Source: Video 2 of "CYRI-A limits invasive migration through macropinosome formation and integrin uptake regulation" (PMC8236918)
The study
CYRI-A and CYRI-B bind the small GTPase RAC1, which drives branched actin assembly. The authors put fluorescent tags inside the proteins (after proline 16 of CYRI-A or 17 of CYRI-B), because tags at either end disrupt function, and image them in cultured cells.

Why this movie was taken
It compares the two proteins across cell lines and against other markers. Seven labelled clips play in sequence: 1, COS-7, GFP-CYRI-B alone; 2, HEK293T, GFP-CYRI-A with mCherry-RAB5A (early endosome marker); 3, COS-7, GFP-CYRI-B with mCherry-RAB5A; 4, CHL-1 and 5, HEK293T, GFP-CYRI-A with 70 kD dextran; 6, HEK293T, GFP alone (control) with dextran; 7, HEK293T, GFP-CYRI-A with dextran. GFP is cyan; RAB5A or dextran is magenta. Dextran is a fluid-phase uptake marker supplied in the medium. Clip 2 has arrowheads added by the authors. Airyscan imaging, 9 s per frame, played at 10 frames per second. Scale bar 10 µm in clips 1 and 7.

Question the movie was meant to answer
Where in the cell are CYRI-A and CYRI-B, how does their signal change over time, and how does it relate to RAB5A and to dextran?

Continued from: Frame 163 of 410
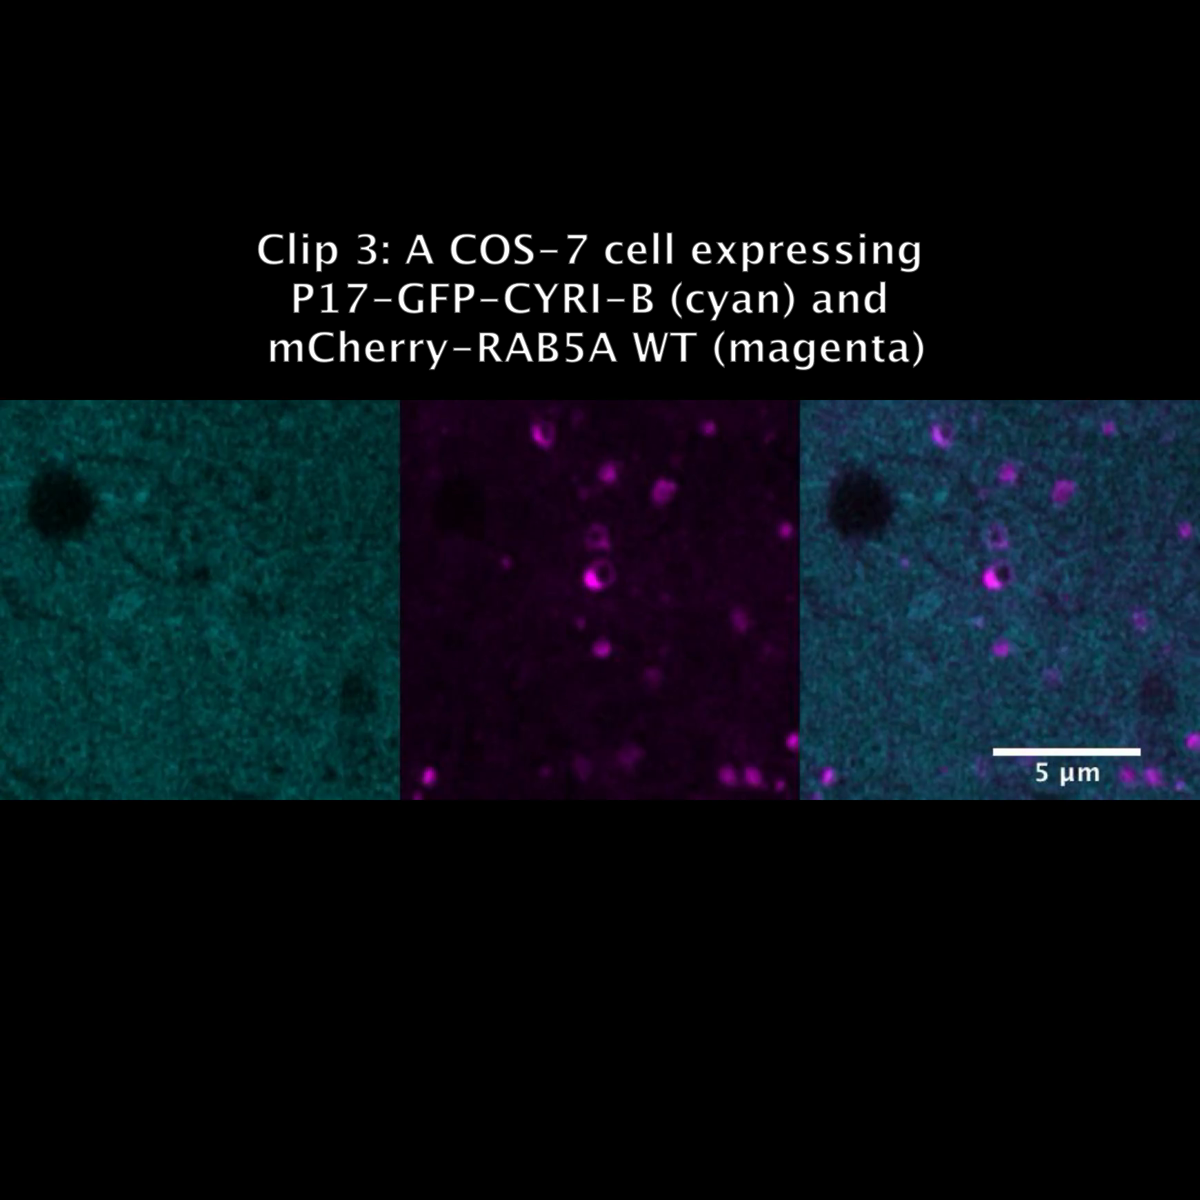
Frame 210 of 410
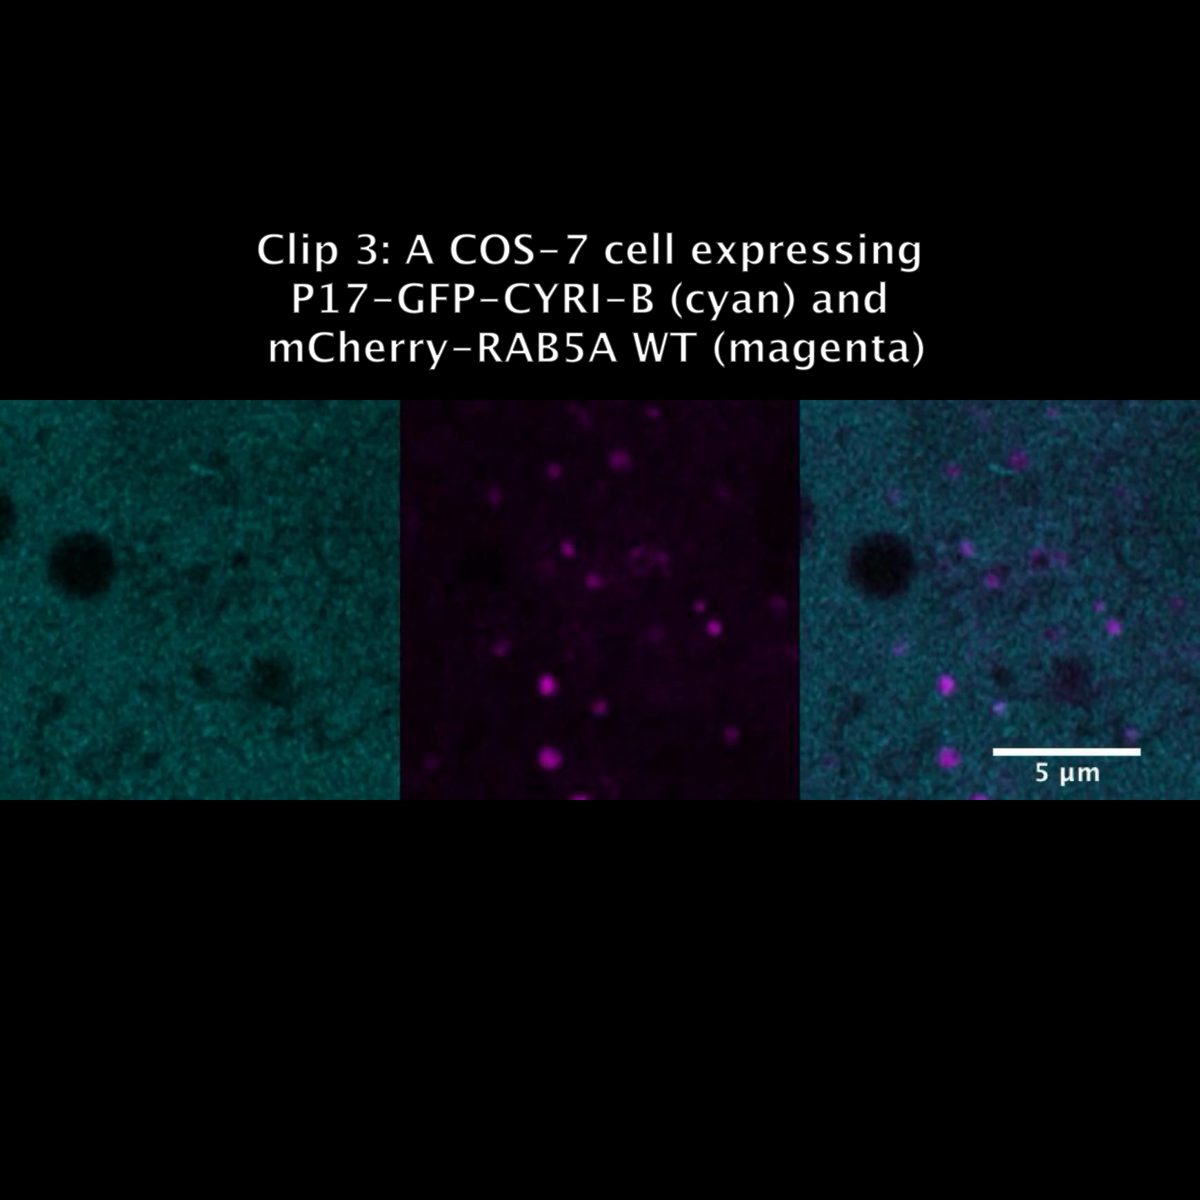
CYRI-B stays mostly cytosolic over these seven minutes and no extensive tubule network re-forms, so the earlier network looks like a discrete episode rather than a standing structure. RAB5A endosomes keep moving and changing. Several become rings about 1 µm wide around lumens that exclude cytosolic CYRI-B, then by the end the field holds mostly small spots and faint rings. The weaker rings could reflect RAB5A loss during maturation, but bleaching, movement and focus shifts could contribute, and I cannot follow each endosome throughout.

CYRI-B has not abandoned membranes entirely. A faint strip about 2 µm long, with little RAB5A, persists for about a minute early on. Later a short tubule below the large vacuole gives way to a cluster carrying both proteins, which sends out a thin thread and then leaves only small spots and rings, like the earlier episode in miniature. Now a CYRI-B tubule only about 1 µm long lies beside a RAB5A spot. This suggests small, brief recruitment events, probably wherever active RAC1 or a suitable lipid reappears. Most RAB5A endosomes and the large vacuole remain without a CYRI-B coat, strengthening the view that RAB5A alone does not retain it.

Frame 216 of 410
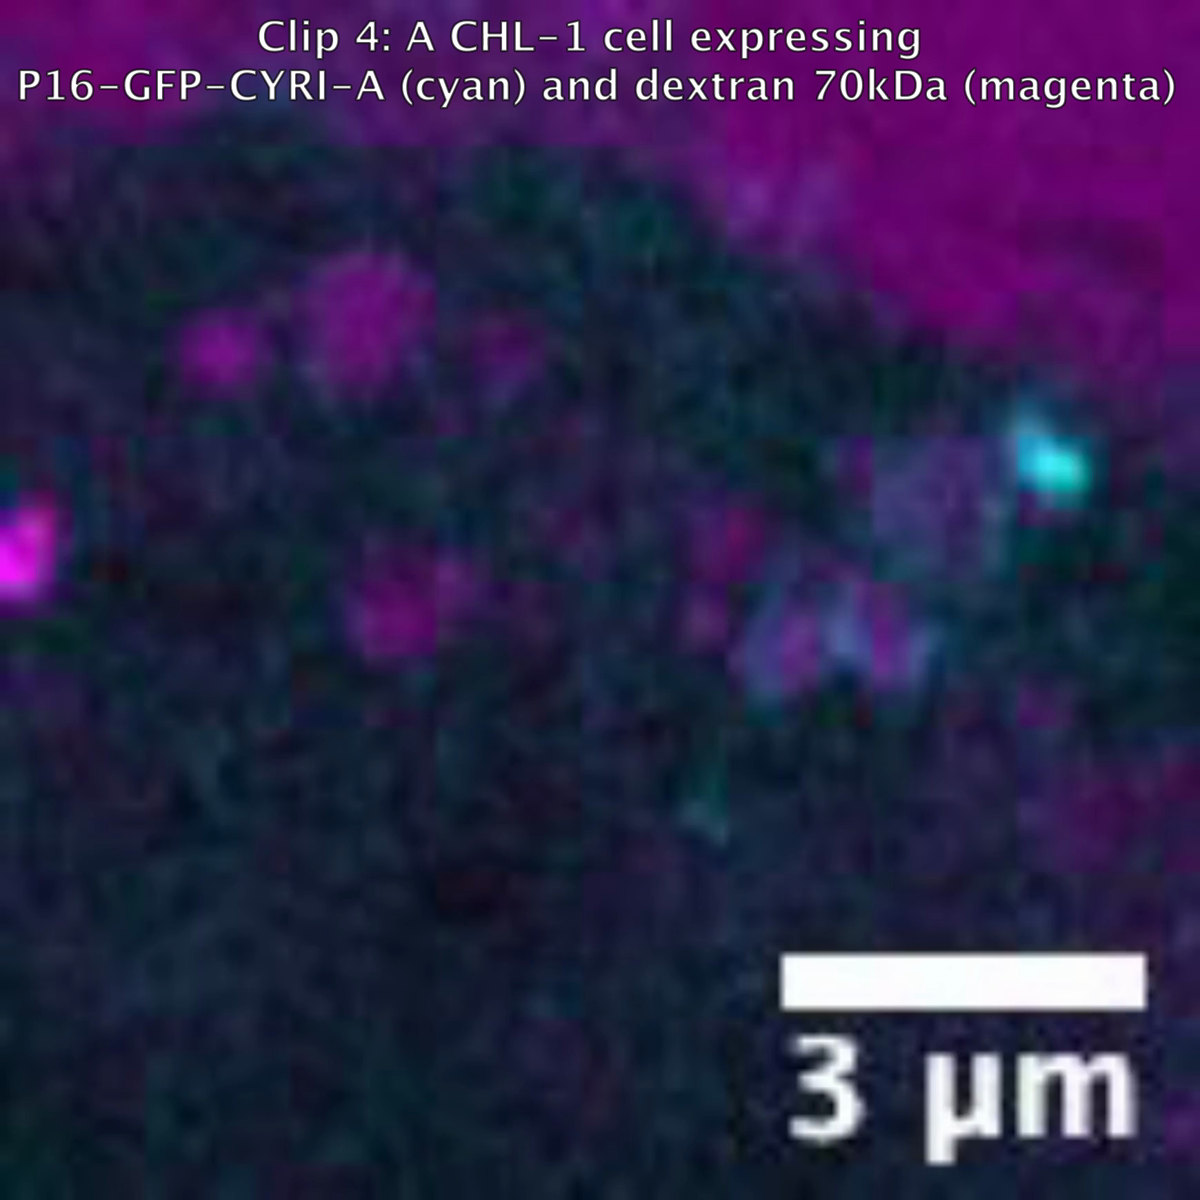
The movie now turns to CYRI-A in a CHL-1 melanoma cell bathed in 70 kD dextran, which gives the fluid marker the RAB5A clips lacked. This cell has been drinking medium: dextran fills the space outside and also several round bodies up to about 1 µm wide inside. Dextran this large is taken up mostly by macropinocytosis, so they are probably macropinosomes.

CYRI-A again selects only some compartments. Its brightest patch lies just inside the cell margin, against a faintly dextran-positive body, and weaker CYRI-A flanks two small dextran-containing bodies slightly deeper. The well-filled bodies further along carry no obvious coat. The brightest dextran body, also uncoated, exceeds the medium, as expected if an older macropinosome shrinks and concentrates its contents.

This fits the early, transient CYRI-A stage seen in clip 2, but one moment cannot establish age. The coated bodies could also still be open to the medium above or below this plane.

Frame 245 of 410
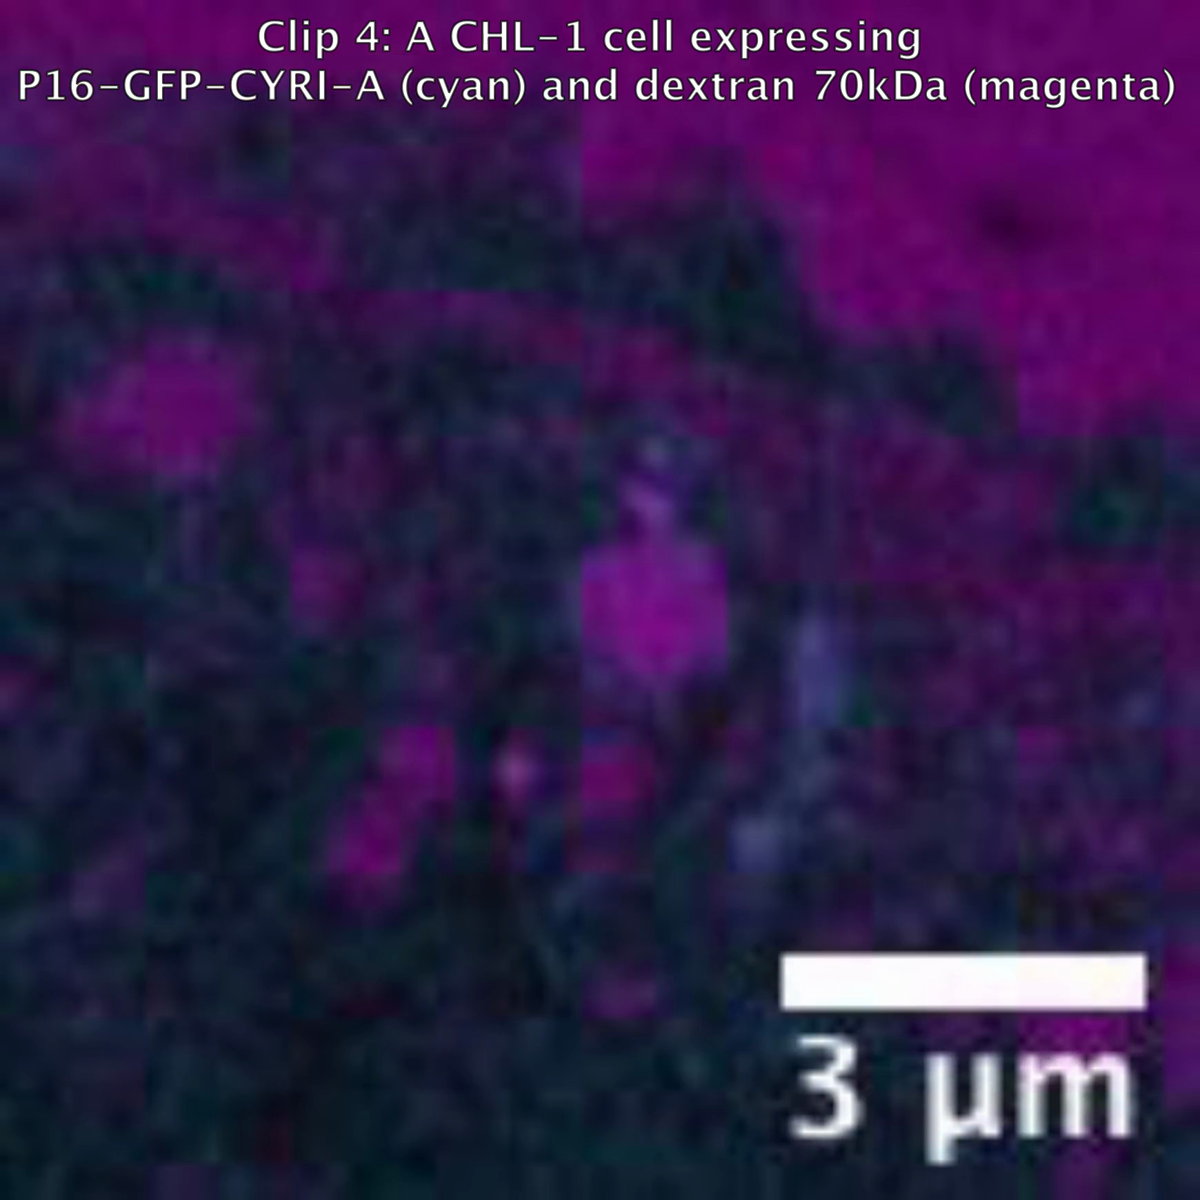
CYRI-A coats new dextran-filled compartments and leaves within about two minutes, while the cargo stays inside. A bright coat, roughly 2 µm across, appears near the margin within 30 s and fades over the next two minutes, leaving dextran at nearly the medium's level. A second ring forms further along the margin, brightens, and is gone after about 1.8 min; its bare dextran body then fades out of view within half a minute. Retained dextran supports the macropinosome identity I inferred in clip 2 and shows that coat loss is not loss of the compartment. Bleaching cannot explain it, because one coat brightens as its neighbour dims, so each compartment follows its own clock.

A dense CYRI-A patch stays attached to the first compartment as its coat fades. The nearly bare lumen then moves about 1 µm against the patch, and within 20 to 30 s the patch thins while a new coat spreads around a dextran lumen there. The likeliest reading is that the patch, perhaps a folded macropinosome, fused with the lumen or gave it membrane, so one lumen was coated twice; a swap of compartments during that jump remains possible. This second coat also leaves, and the remaining body ends compact, with dextran slightly above the medium, beside a faint CYRI-A strip. Local RAC1 inactivation could drive the release, but RAC1 is not shown.

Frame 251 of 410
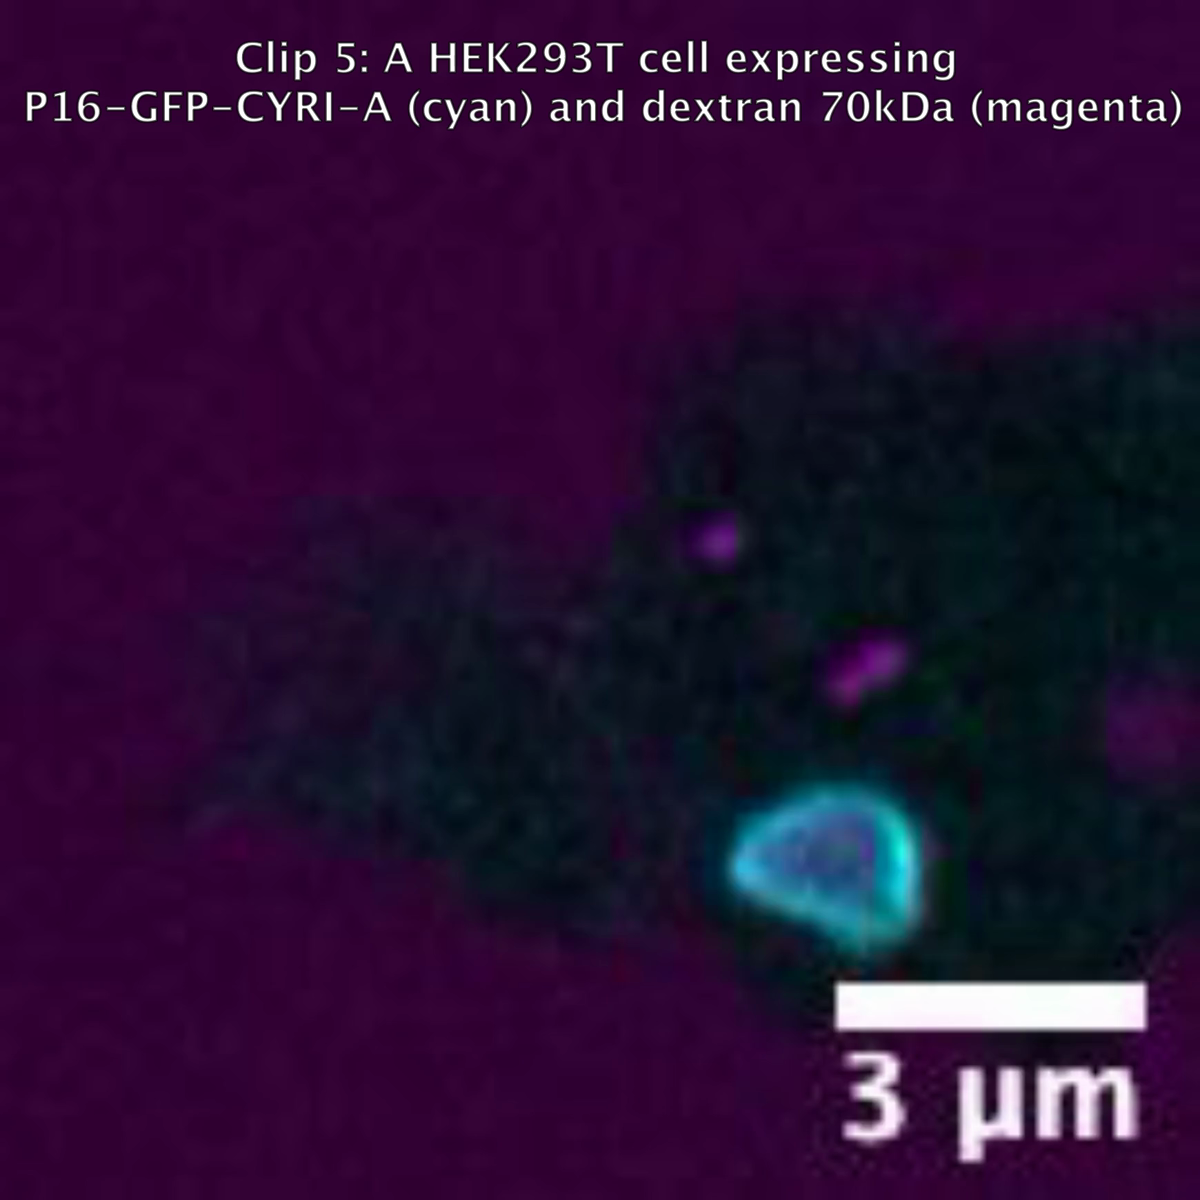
CYRI-A now coats a dextran-containing compartment in a HEK293T cell, joining in one cell type what clips 2 and 4 showed separately. The coat forms a complete, angular ring nearly 2 µm across, only about 0.5 µm inside the cell margin, and it far outshines the faint cytosolic pool, so most of the visible CYRI-A is concentrated on this one membrane. Its lumen holds dextran at roughly the level of the medium, as expected for freshly trapped fluid, though CYRI-A haze from membrane above and below makes that comparison rough.

The pointed, uneven outline suggests a young macropinosome that has not yet rounded up, but it could still be open to the medium outside this plane. CYRI-A is densest on the side facing the cell interior, perhaps because active RAC1 or membrane folding is greatest there.

Two smaller bodies hold dextran brighter than the medium and lack a coat, consistent with older, concentrated cargo. A single moment cannot confirm their age.

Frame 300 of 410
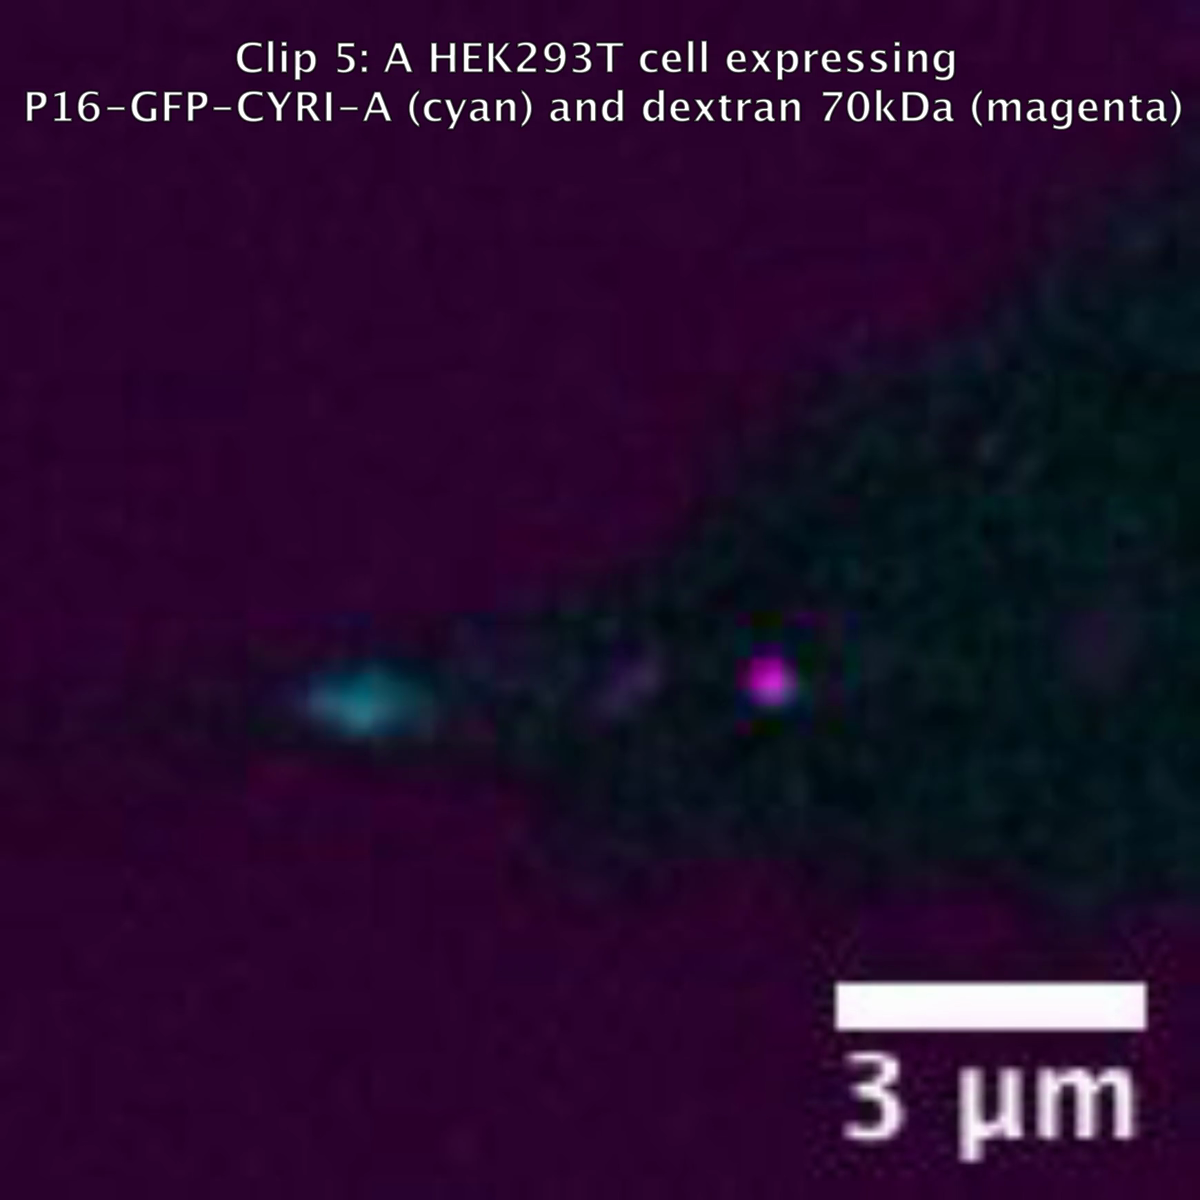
CYRI-A completes one recruitment episode and starts another here, in about seven minutes. The angular coat collapses to cytosolic level within only 27 s, and the same compartment can be followed frame by frame as a bare, rounder body about 1 µm wide. Its dextran does not brighten over the next 1.5 min or so, so coat loss precedes any visible concentration of cargo. A much brighter dextran body then drifts into the plane beside it. Both are visible together for nearly a minute, so the bright one is a separate, probably older compartment, not the first one concentrating.

No strong coat is seen for a few minutes while the broad, thin protrusion reshapes and narrows. CYRI-A then gathers as a beaded chain within it. After about a minute and a half the chain gives way, between two frames, to a dimly coated oval nearer the cell body, whose coat brightens strongly over the next half minute. The beads may be small vesicles that fused, or a folded cup or tubule that swelled. This coat dims, partly recovers and is lost as the compartment moves about 1.5 µm inward with the retracting protrusion, leaving a smaller, fading coated spot. The second coat's brightness rules out bleaching as the cause of the first loss; local RAC1 inactivation remains plausible.

